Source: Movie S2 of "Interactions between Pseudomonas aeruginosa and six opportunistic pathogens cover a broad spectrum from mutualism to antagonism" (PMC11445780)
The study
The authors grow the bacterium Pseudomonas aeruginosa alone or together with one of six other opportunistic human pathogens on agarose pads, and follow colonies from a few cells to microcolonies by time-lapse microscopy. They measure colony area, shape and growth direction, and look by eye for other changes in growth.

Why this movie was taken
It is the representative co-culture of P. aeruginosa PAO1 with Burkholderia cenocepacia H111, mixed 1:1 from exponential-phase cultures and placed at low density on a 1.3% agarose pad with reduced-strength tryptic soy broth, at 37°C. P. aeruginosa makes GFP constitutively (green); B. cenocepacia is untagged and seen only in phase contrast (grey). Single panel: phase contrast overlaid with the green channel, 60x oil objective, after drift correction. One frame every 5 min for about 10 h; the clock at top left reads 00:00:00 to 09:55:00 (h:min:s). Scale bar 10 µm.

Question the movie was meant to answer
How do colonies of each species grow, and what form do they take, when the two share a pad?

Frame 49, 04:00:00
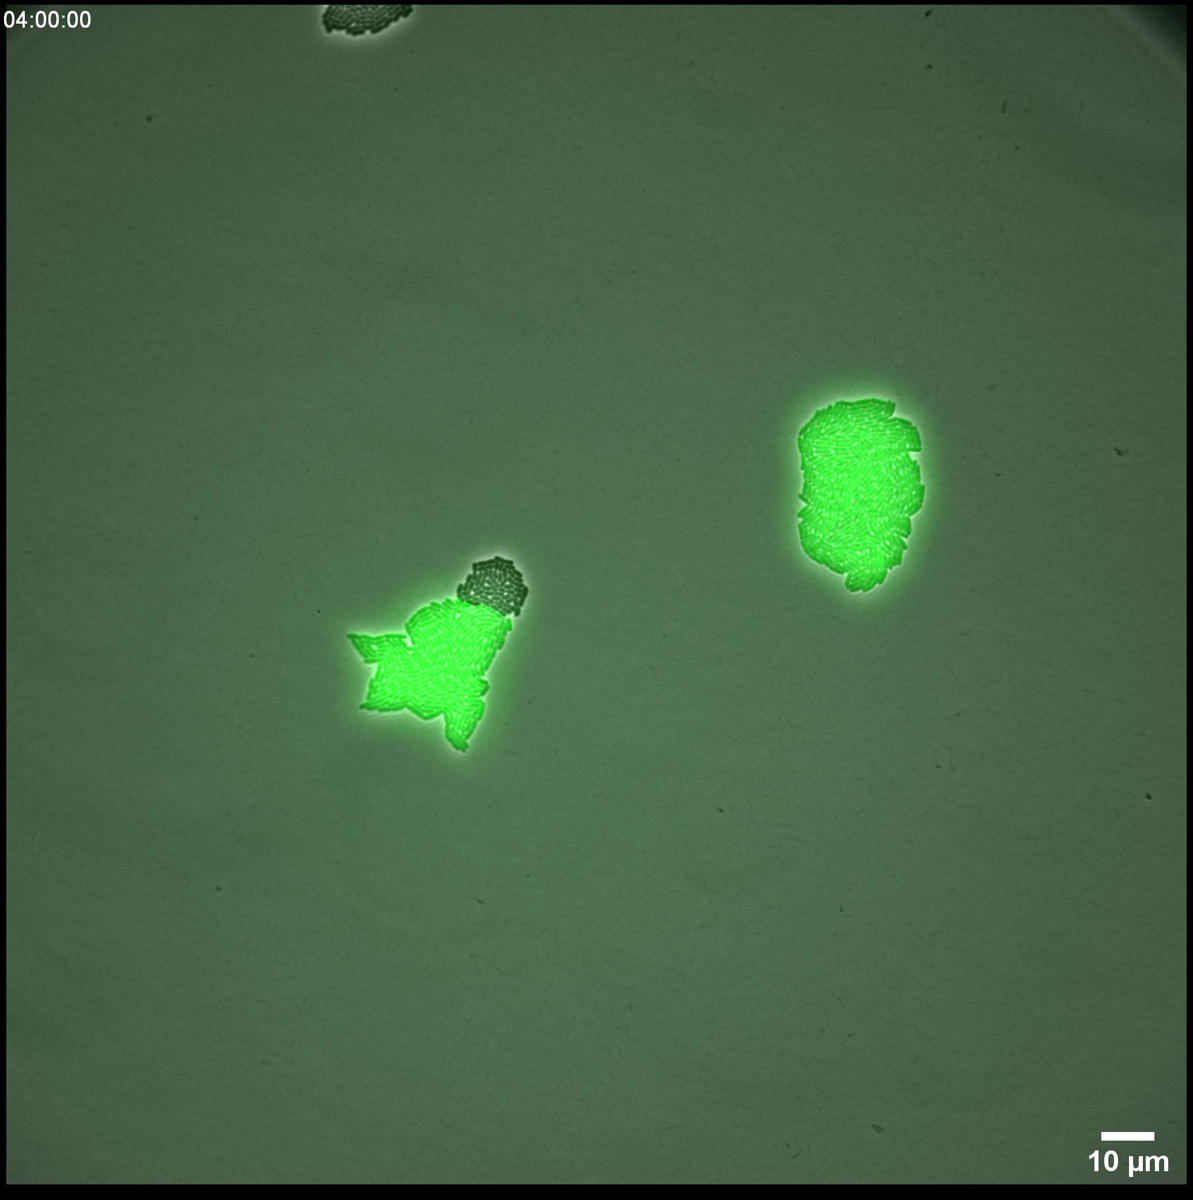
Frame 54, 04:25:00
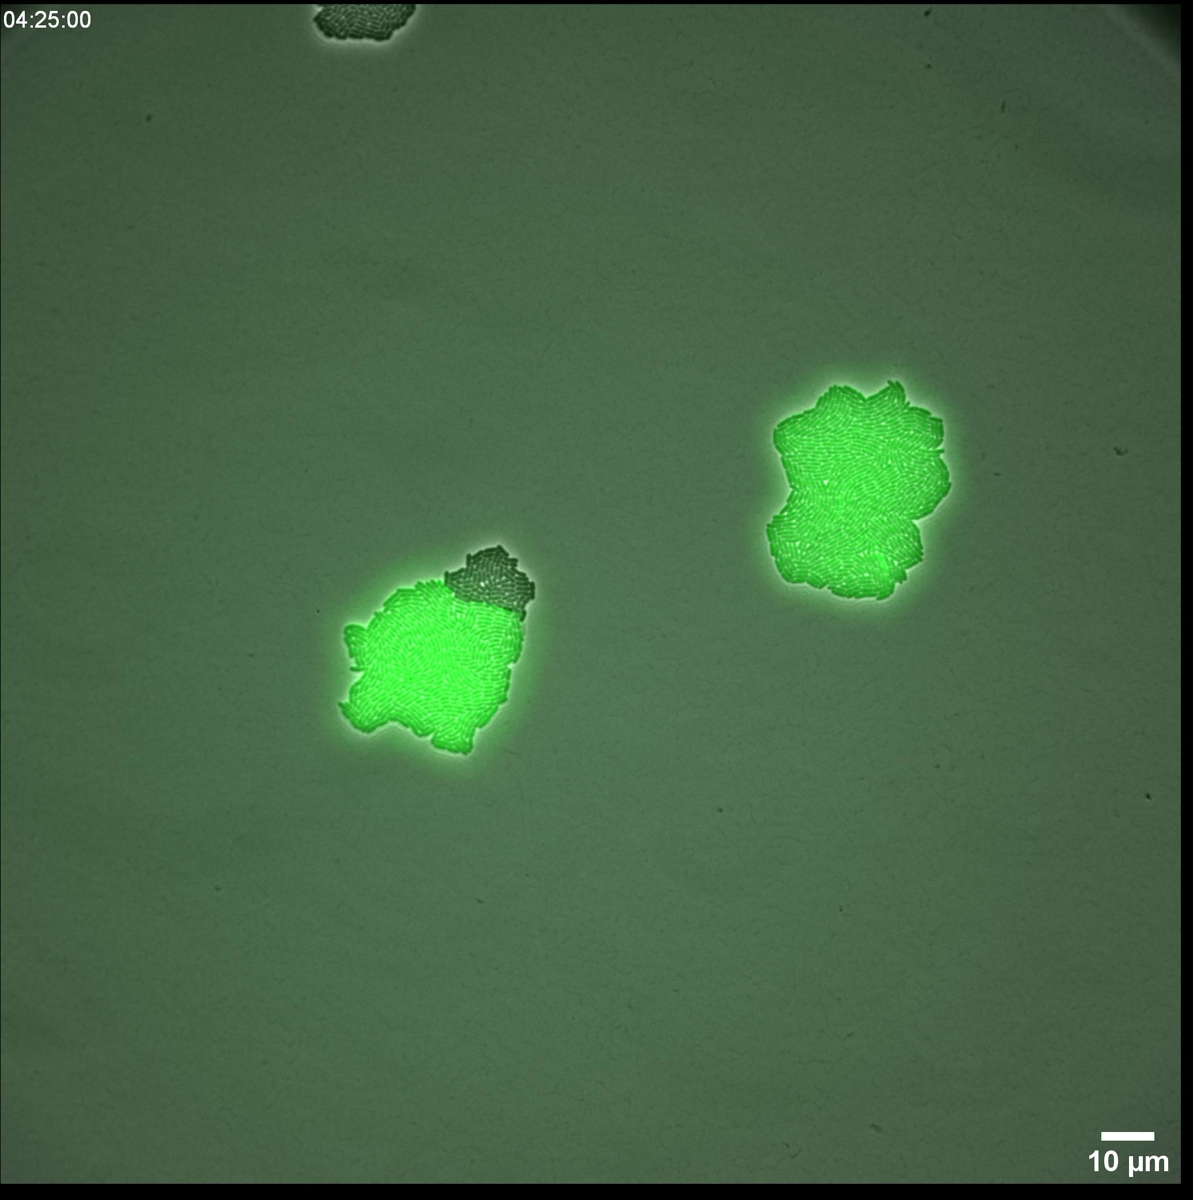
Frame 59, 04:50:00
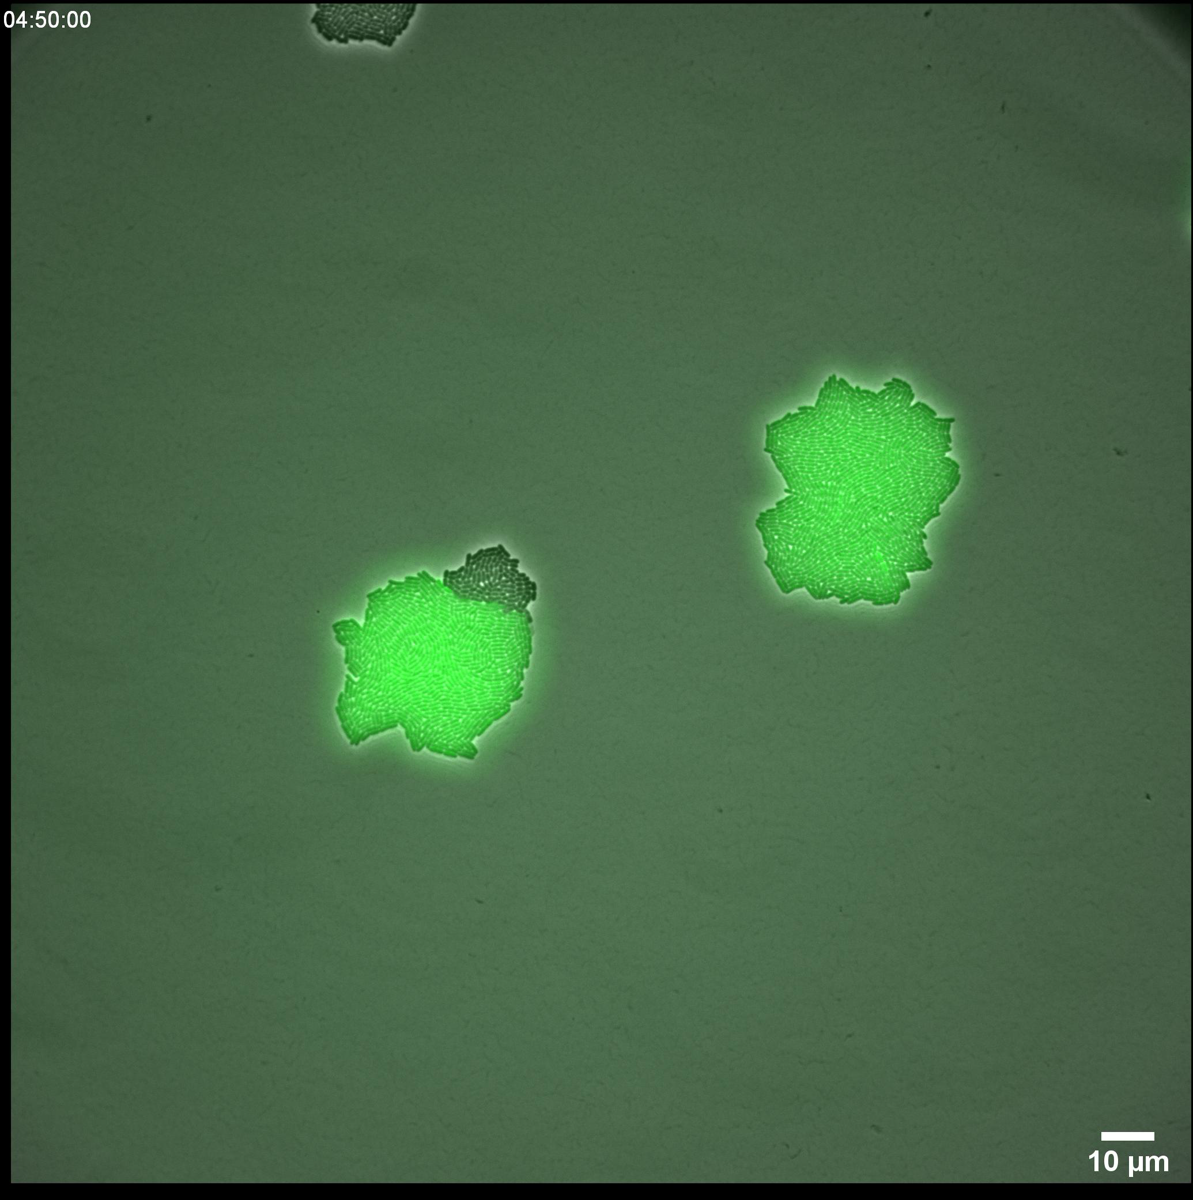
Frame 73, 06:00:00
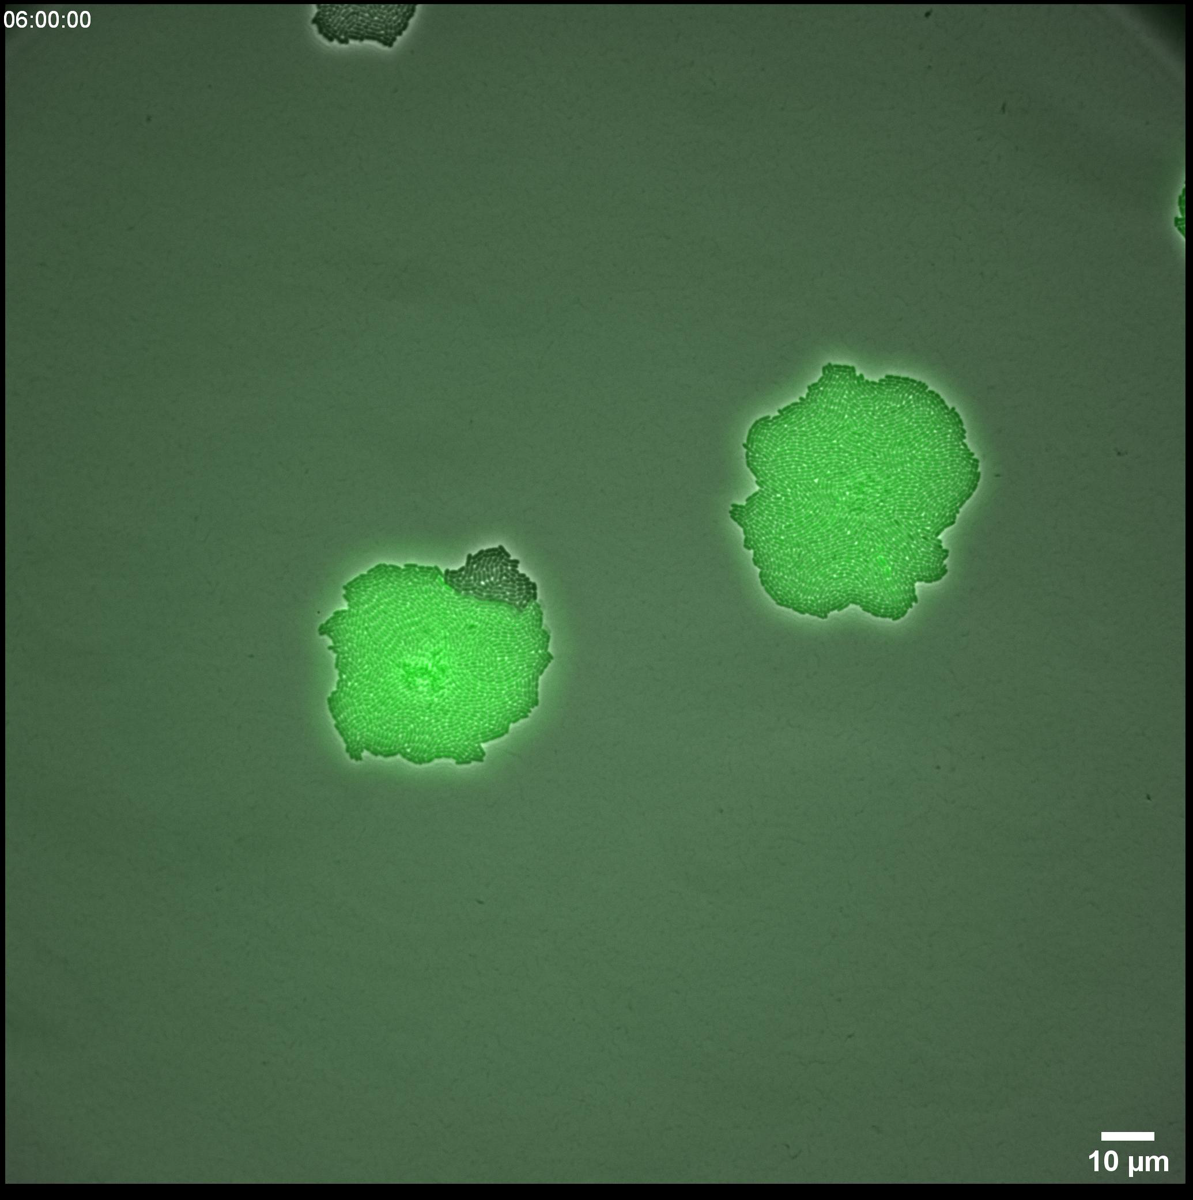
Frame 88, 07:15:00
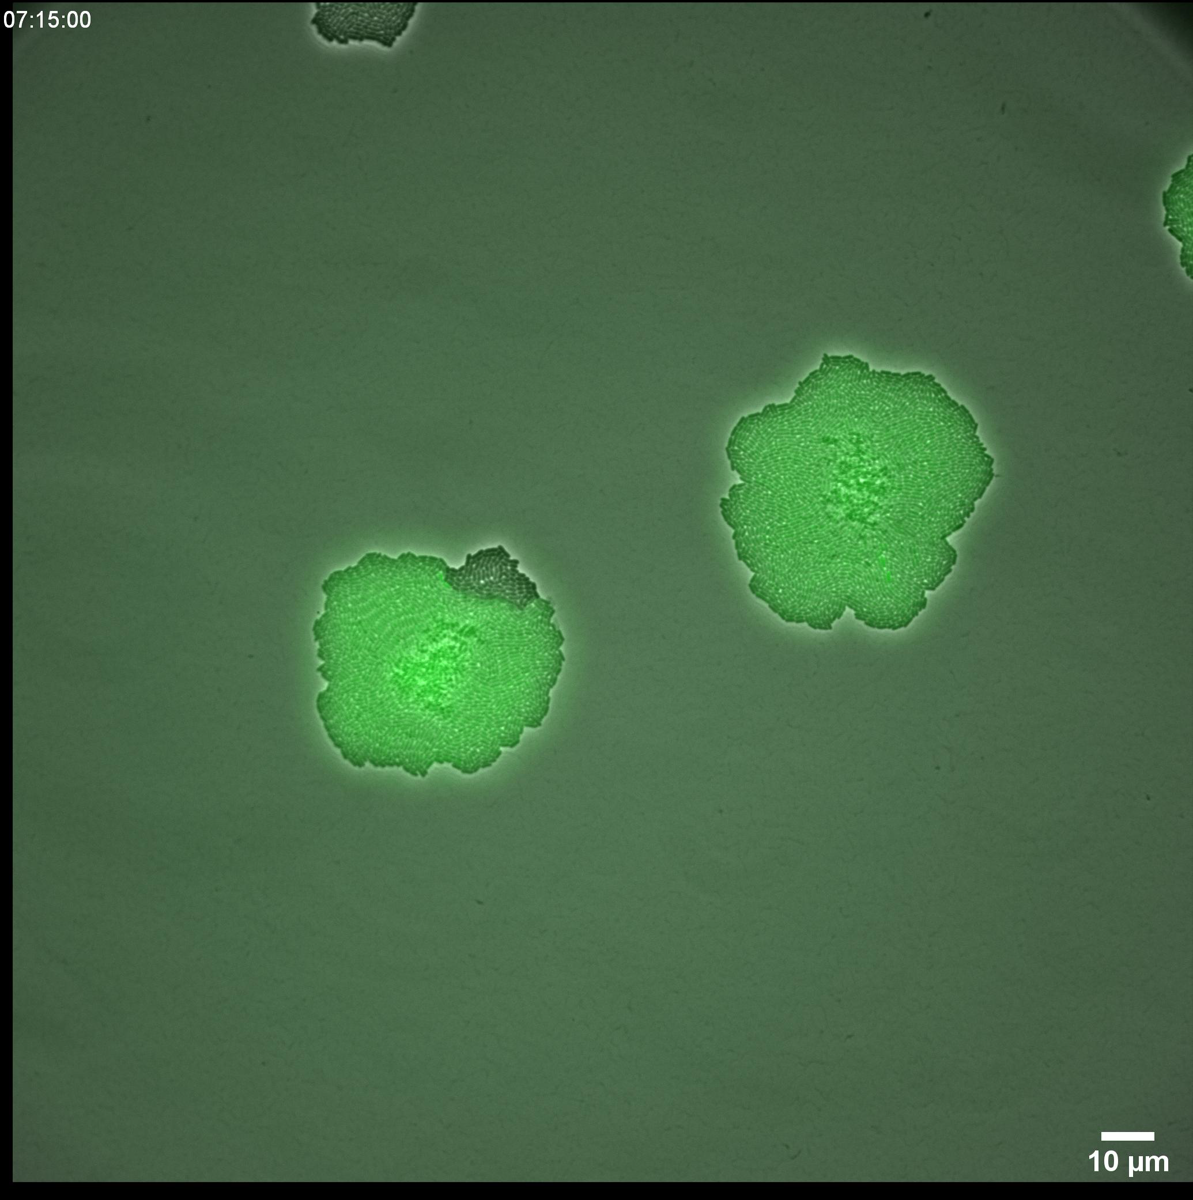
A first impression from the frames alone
P. aeruginosa leaves the single layer at its centre, about an hour earlier in the smaller colony that touches B. cenocepacia. Seen: the touching colony's centre loses orderly packing from about 05:05 to 05:15, and the patch grows and stays brighter in GFP. The distant colony does the same only from about 06:00 to 06:10, although it is larger. Known: in E. coli under agarose, in-plane compression pushes crowded central cells out of the layer. If size alone set the threshold, the distant colony should have gone first. Inference: a non-yielding B. cenocepacia edge may raise internal pressure, or its products may alter P. aeruginosa adhesion or cell length. Co-culture could then shift growth into a second layer that area measurements miss. With one colony each, founder geometry could explain the order.

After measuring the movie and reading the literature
Touching colony starts piling up first, once
In one pair of Pseudomonas colonies, the one touching a stalled Burkholderia colony apparently began stacking a second layer 35 to 55 minutes before the larger untouched one, but touching colonies clearly went first in only 1 of 3 pairs across the movies, and the paper already reports the stacking itself.

The tests that would decide whether contact matters, many colonies with and without contact, inert obstacles and z-stacks, cannot be run here. What follows is one pair plus a few colonies from other movies.

The observation is real. Both large P. aeruginosa colonies change at their centres from an orderly sheet of rods to a disordered, relatively brighter patch. Phase roughness steps up at frame 63 (05:10) in the colony touching B. cenocepacia and rises steadily from frames 73-74 (06:00-06:05) in the distant one; a fixed disk suggests the latter began gradually, perhaps by frame 70. The lag is 35-55 minutes. The touching colony was smaller: 1181 µm², or 1365 µm² with its neighbour, against 1814-1954 µm². A global focus change is unlikely because the two differ in time within one field.

The contact interpretation is not supported. The B. cenocepacia colony is a fixed obstacle up to onset: it had stopped enlarging and did not move. Yet the first patch lay 1.0 µm from the P. aeruginosa centroid and 16.4 µm from the neighbour, and P. aeruginosa was spreading as fast as in the distant colony. Central onset without a neighbour is what E. coli does under agarose. Against my reading, colony outline does not remove the size gap, and the combined patch spread slightly more slowly than the distant colony.

Across movies, the touching colony clearly went first in 1 of 3 pairs. With A. baumannii, an untouched colony forms a central patch while the touching one shows only scattered dark cells by eye, although automatic roughness later favours the touching one and a second untouched colony shows no clear patch. With E. faecium the two are unresolved in time, and the touching colony layers along the line where it is pushed. Untouched colonies showed central disorder in 3 of 4 scored, so contact is not required. A bright spot in the distant colony might even be an earlier out-of-plane cell.

The source paper already reports the general result: double layers in 11 of 11 co-culture colonies with B. cenocepacia against 8 of 28 in monoculture, and the warning that area underestimates growth. It measured them at the last time point. What is left is the order within one pair. My inference is that its comparison may partly reflect size, since co-culture colonies reach about three times the monoculture area.

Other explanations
1. An immovable B. cenocepacia edge raises pressure and brings onset forward (about 0.15). For: it stopped enlarging by about frame 54 (190 µm², 184 at frame 62) and shifted 0.2 px or less (about 0.04 µm) in frames 56-62; GFP per area was higher in T at frame 62 (151 against 129.5), compatible with crowding; the combined patch spread slightly more slowly. Against: the onset site is not displaced toward the wall; P. aeruginosa's own spread was not reduced before onset; S1 gives the opposite order by eye; part of the GFP difference predates contact. After frame 62 small shifts of up to 1 px were measured, not all matched by the reference colony, so immobility is shown only up to onset.
2. Diffusible B. cenocepacia products acting by distance (about 0.1). For: the paper finds more P. aeruginosa double layers in this co-culture and offers diffusible molecules as one option. Against: no distance or dose data. It could explain why both colonies layer; the order would need a gradient nobody measured.
3. A fixed size threshold: excluded for this pair by area and not supported by inscribed radius.
4. Artefact of focus, bleaching or display (about 0.05): argued against by staggered timing in one field.
5. An earlier isolated out-of-plane cell in D: cannot tell; it would reverse the stated order.

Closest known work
Nearest opened: PMC11445780 (source). Same: double layers in the same co-culture, more than in monoculture, and the point that area misses them. Differs: end-point frequency and area, no onset or contact.
PMC4208374 (Grant et al. 2014; passages opened). Same: sharp 2D-to-3D transition under agarose, starting near the centre, with slower area growth afterwards. Differs: E. coli alone, no neighbour, size studied against agarose concentration.
PMC8426923 and PMC6180060: search openings only, related settings.
What is left as new: the 35-55 min order in one pair. Four searches found no paper on neighbour contact and second-layer timing; that is a limited search.

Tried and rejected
Inscribed radius as the hidden threshold: not supported, equal at frame 62 but only T layered. Slower spread of P. aeruginosa in T before onset: not found. Yielding of B. cenocepacia before onset: not found. Fixed disk: missed T's first patch, but usable for D, where it shows a gradual start. Segmentations in checks leaked and were discarded. Roughness maxima for S1 and S4 have no clear step, and the late S1 touching mask jumps in area (943 to 1137 µm² between frames 86 and 92, probably taking in the neighbour), so those onsets are by eye and weaker.

